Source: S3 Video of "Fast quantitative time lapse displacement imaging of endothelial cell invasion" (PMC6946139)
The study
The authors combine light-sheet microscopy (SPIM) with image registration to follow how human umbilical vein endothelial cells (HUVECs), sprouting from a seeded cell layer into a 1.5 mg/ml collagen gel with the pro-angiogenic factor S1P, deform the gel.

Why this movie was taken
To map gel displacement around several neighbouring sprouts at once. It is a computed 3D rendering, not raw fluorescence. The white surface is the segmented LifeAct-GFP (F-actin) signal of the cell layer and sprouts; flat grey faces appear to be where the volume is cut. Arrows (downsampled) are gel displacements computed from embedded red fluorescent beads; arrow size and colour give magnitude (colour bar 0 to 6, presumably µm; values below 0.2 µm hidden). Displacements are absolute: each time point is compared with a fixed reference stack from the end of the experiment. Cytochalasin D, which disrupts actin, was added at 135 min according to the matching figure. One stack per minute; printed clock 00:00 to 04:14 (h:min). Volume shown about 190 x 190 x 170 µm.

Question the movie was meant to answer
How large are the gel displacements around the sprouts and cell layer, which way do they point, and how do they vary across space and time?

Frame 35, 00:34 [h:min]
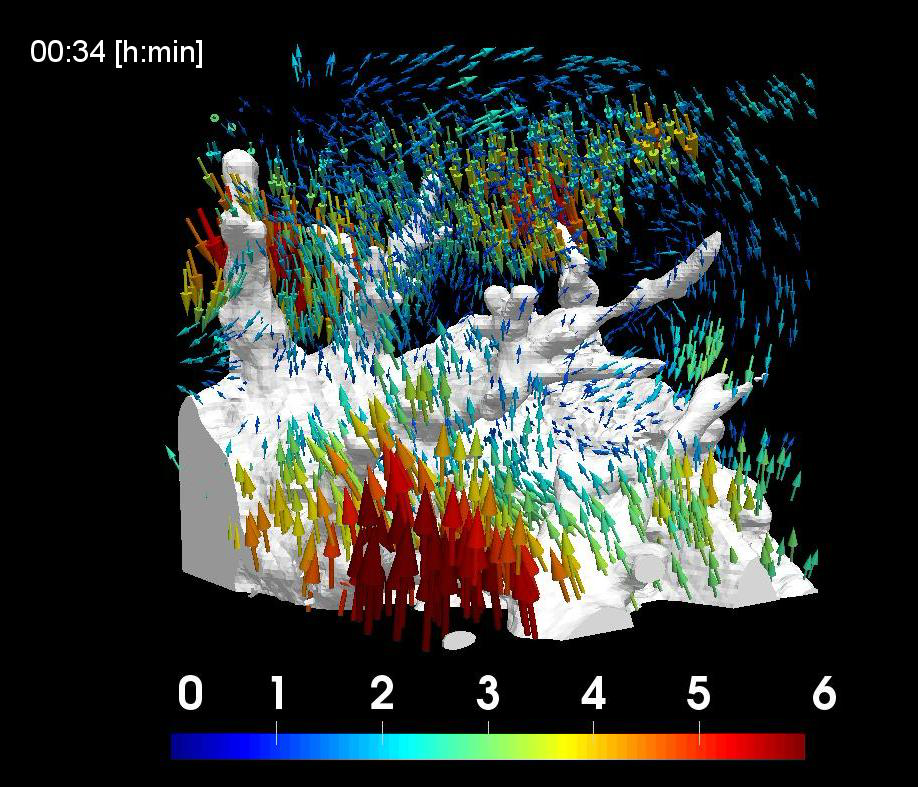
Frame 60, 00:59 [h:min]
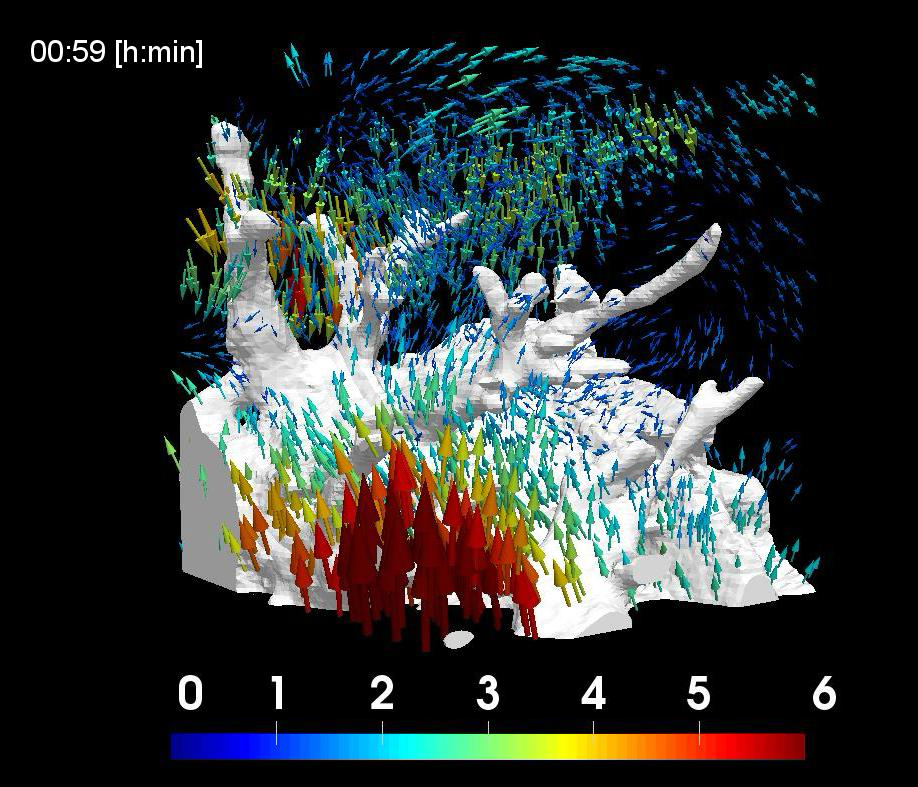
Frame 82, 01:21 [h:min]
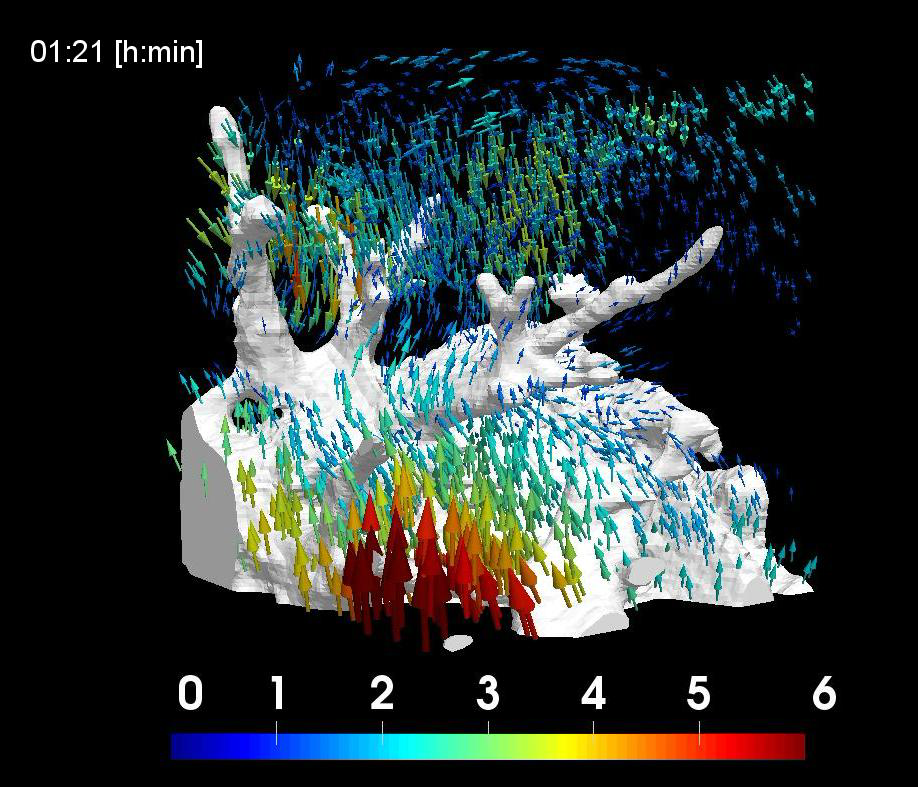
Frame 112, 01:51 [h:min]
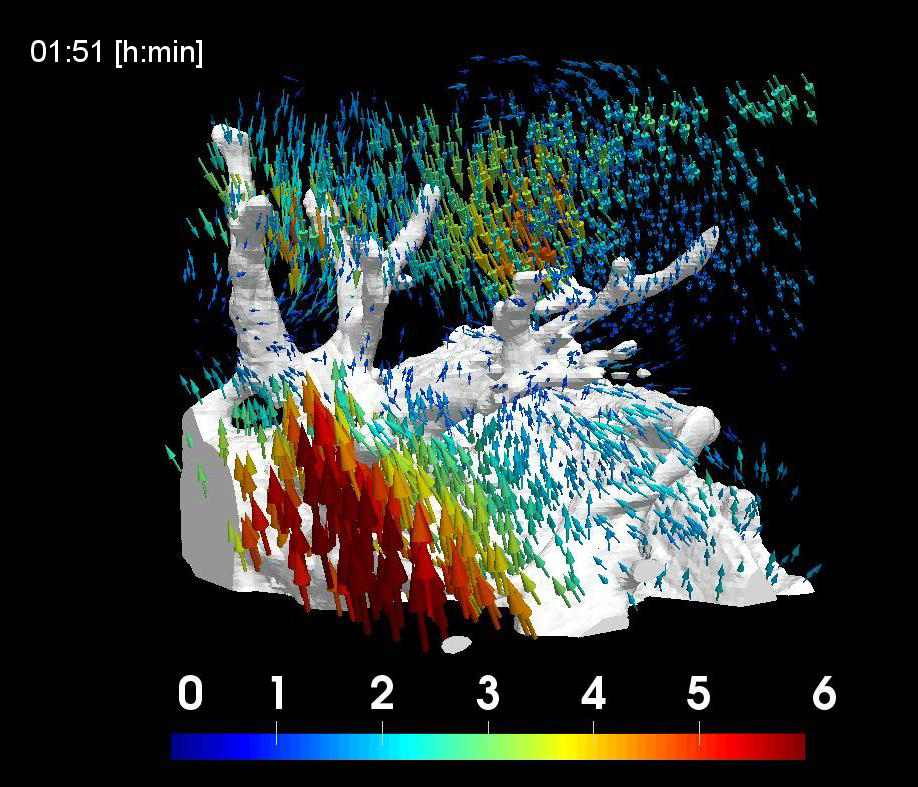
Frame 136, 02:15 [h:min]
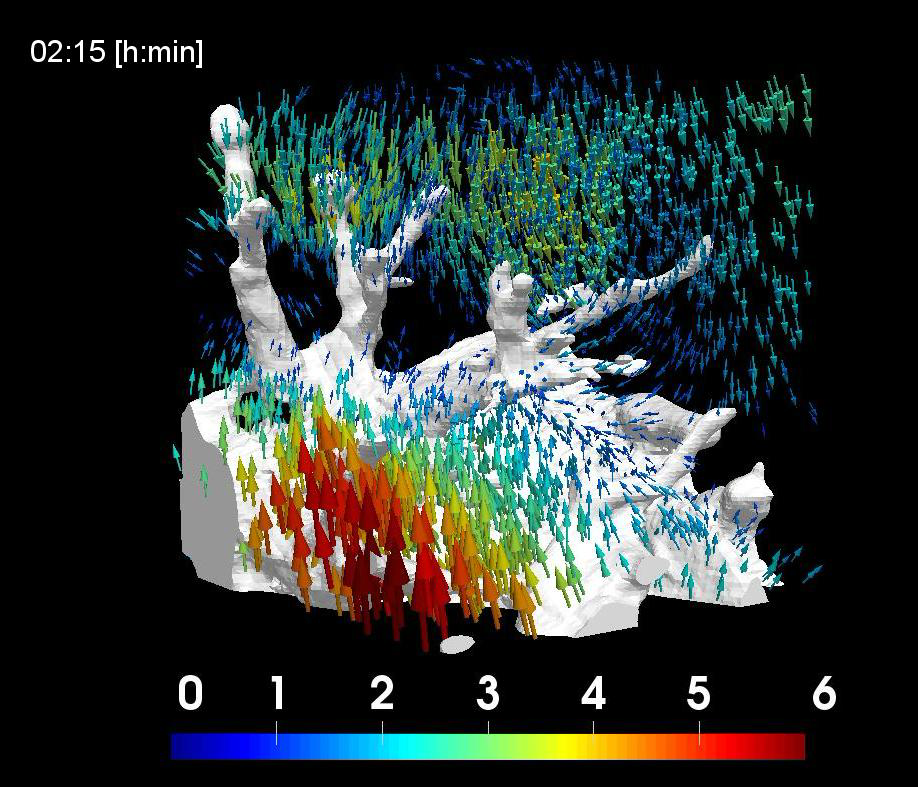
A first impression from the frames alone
Large gel displacement recurs in pulses at one basal site. Seen: outward displacement above 5 repeatedly spreads from the near edge to the same short column. It does so at about 00:36-00:44, at 01:48-01:56, and again around 02:15-02:26, just after the suspected interruption. In between it shrinks back to a narrower patch. The first two episodes rise within a few minutes and subside within roughly 10-20 minutes. Gel between the tall sprouts rises in the first episode but not in the second. Inference: a group of follower or layer cells may contract episodically at a fixed site. Alternatives are stick-slip of the gel or its attachment, or registration flipping between two solutions where displacement is large and close to the volume edge. Two clear episodes plus one confounded episode do not establish a period.

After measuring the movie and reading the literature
One short sprout repeatedly tugs the gel
In one sample, gel beside one short blood-vessel sprout was strongly displaced within minutes, sprang back about ten minutes later and was displaced again an hour on, as the authors' own graph for that sprout shows; a third episode starts in the minute a drug was added.

What could not be tested comes first: no raw beads, no registration residuals, no contractility reporter and no second sample. The result is one site in one sample, with three listed episodes of which two start without a whole-volume jump.

Endothelial sprouts pull on the collagen they invade. The first reader saw a basal site, by a short column at the near edge, where displacement surged and receded. That is correct. Against the movie's colour bar the region rose from 3.4 to 4.9 between minutes 33 and 37, held until 45, and fell to 3.5 by 48. It rose again from 2.7 to 4.4 between minutes 102 and 115 and was near 3.1 by 130. A trace from movie S5 shows both rises but not the second fall, perhaps because its scale clips. The third episode starts with a one-frame jump over the whole volume at minute 135, the minute Fig 2 gives for cytochalasin D, so it is not a spontaneous pulse. Smaller rises also occur; there is no evidence of a period.

The chief worry was registration flipping between two answers against a distant end state. The right panel of S6 compares each stack with one 5 min earlier. In episode 1 the gel by the column moves up and the gel between the tall sprouts moves down, closing on the layer; at minutes 46-51 both reverse. Rigid drift cannot do that. Episode 2 shows only the upward patch. The cells, imaged in another colour, agree at the onset of episode 1: the column tip shifts 3-4 pixels up while the cut face stays still, with a planted shift recovered. They do not return when the gel recoils, which counts against simple relaxation of the column and leaves slip or loss of grip open; for episode 2 this test is missing. I put real cell-related motion at about 75% for episode 1 and 60% for episode 2, and episodic contraction as the cause of both at about 50%.

The finding is not new. The column is the authors' sprout (viii). Fig 2a,b picture minutes 40, 45 and 50; Fig 2f and S8 plot two strong peaks near 40 and 50 min and a smaller return around 100-125 min. The text singles out sprout (viii) at 40 min and calls activity non-synchronous. Left unsaid is only that the two peaks are one held displacement and its reversal, and that the site acts again. Earlier work describes pull and release by sprouting cells at coarser time steps. A loose end is that the volume also jumps at 00:15, the time S4 Fig gives for drug addition in its experiments.

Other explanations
Registration flipping between two solutions: about 10% for episode 1, 20% for episode 2. Different-reference fields reproduce rise and reversal of episode 1 and the cell surface moves at its onset, but beads and algorithm are shared and no residuals are given.
Stick-slip or partial detachment of gel near the edge: about 25%. It fits the fast rise and fall of episode 1 and the cell surface not returning with the gel; it fits the slow episode 2 less well.
Stage drift or handling: rejected for episode 1 by the two-sided field, unlikely for the local episode 2; likely contributes to 02:15 and 00:15, where the whole volume steps in one frame.
Drug effect: episode 3 begins in the minute Fig 2 gives for cytochalasin D. S4d and S1 describe addition at 15 min in recordings of about the same length, and this movie also jumps at 00:15. Whether it is one of those four is unknown; if so, all episodes follow addition. I follow Fig 2.

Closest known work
Nearest: PMC6946139 (source, opened): same data, same sprout, same pulses plotted. Left as new: only the wording that the two peaks are one held displacement and its reversal, and that the site acts again.
PMC4763258 (opened in passages): endothelial sprouts in collagen with beads at 15-20 min intervals; tip cells pull, push and release, stalk cells pull or push. Same kind of event, slower sampling; no minute-scale repeat at one base site in the passages read.
PMC8044977 (opened in passages): sprout diameter fluctuations mirrored by collagen motion at 20 min frames; no displacement pulses at one site in the passages read.
PMC7854660 (opened in passages): time-varying collagen displacement around tumour spheroids; no such pulses found.
PMC7345655 (listing only): OCM with volume correlation of sprouting endothelial cells in collagen.

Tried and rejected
Two first attempts at tracking the cell surface used boxes on the wrong structures and are discarded; only a check, with boxes placed after viewing the structures and a planted shift, is used. In a check the sprout (ii) stem and arm boxes had an offset of 1-2 px in the planted control and often too little clear surface, so they are weak. Its printed output was cut off before the episode 2 rows, so surface motion there is untested. I considered that S1 might be sprout (ii); its late shape is static while (ii) retracts in Fig 2d,g, so no link is claimed. No period is claimed from two episodes. Colour-area counts are not amplitudes. Raw deposited beads could not be reached.

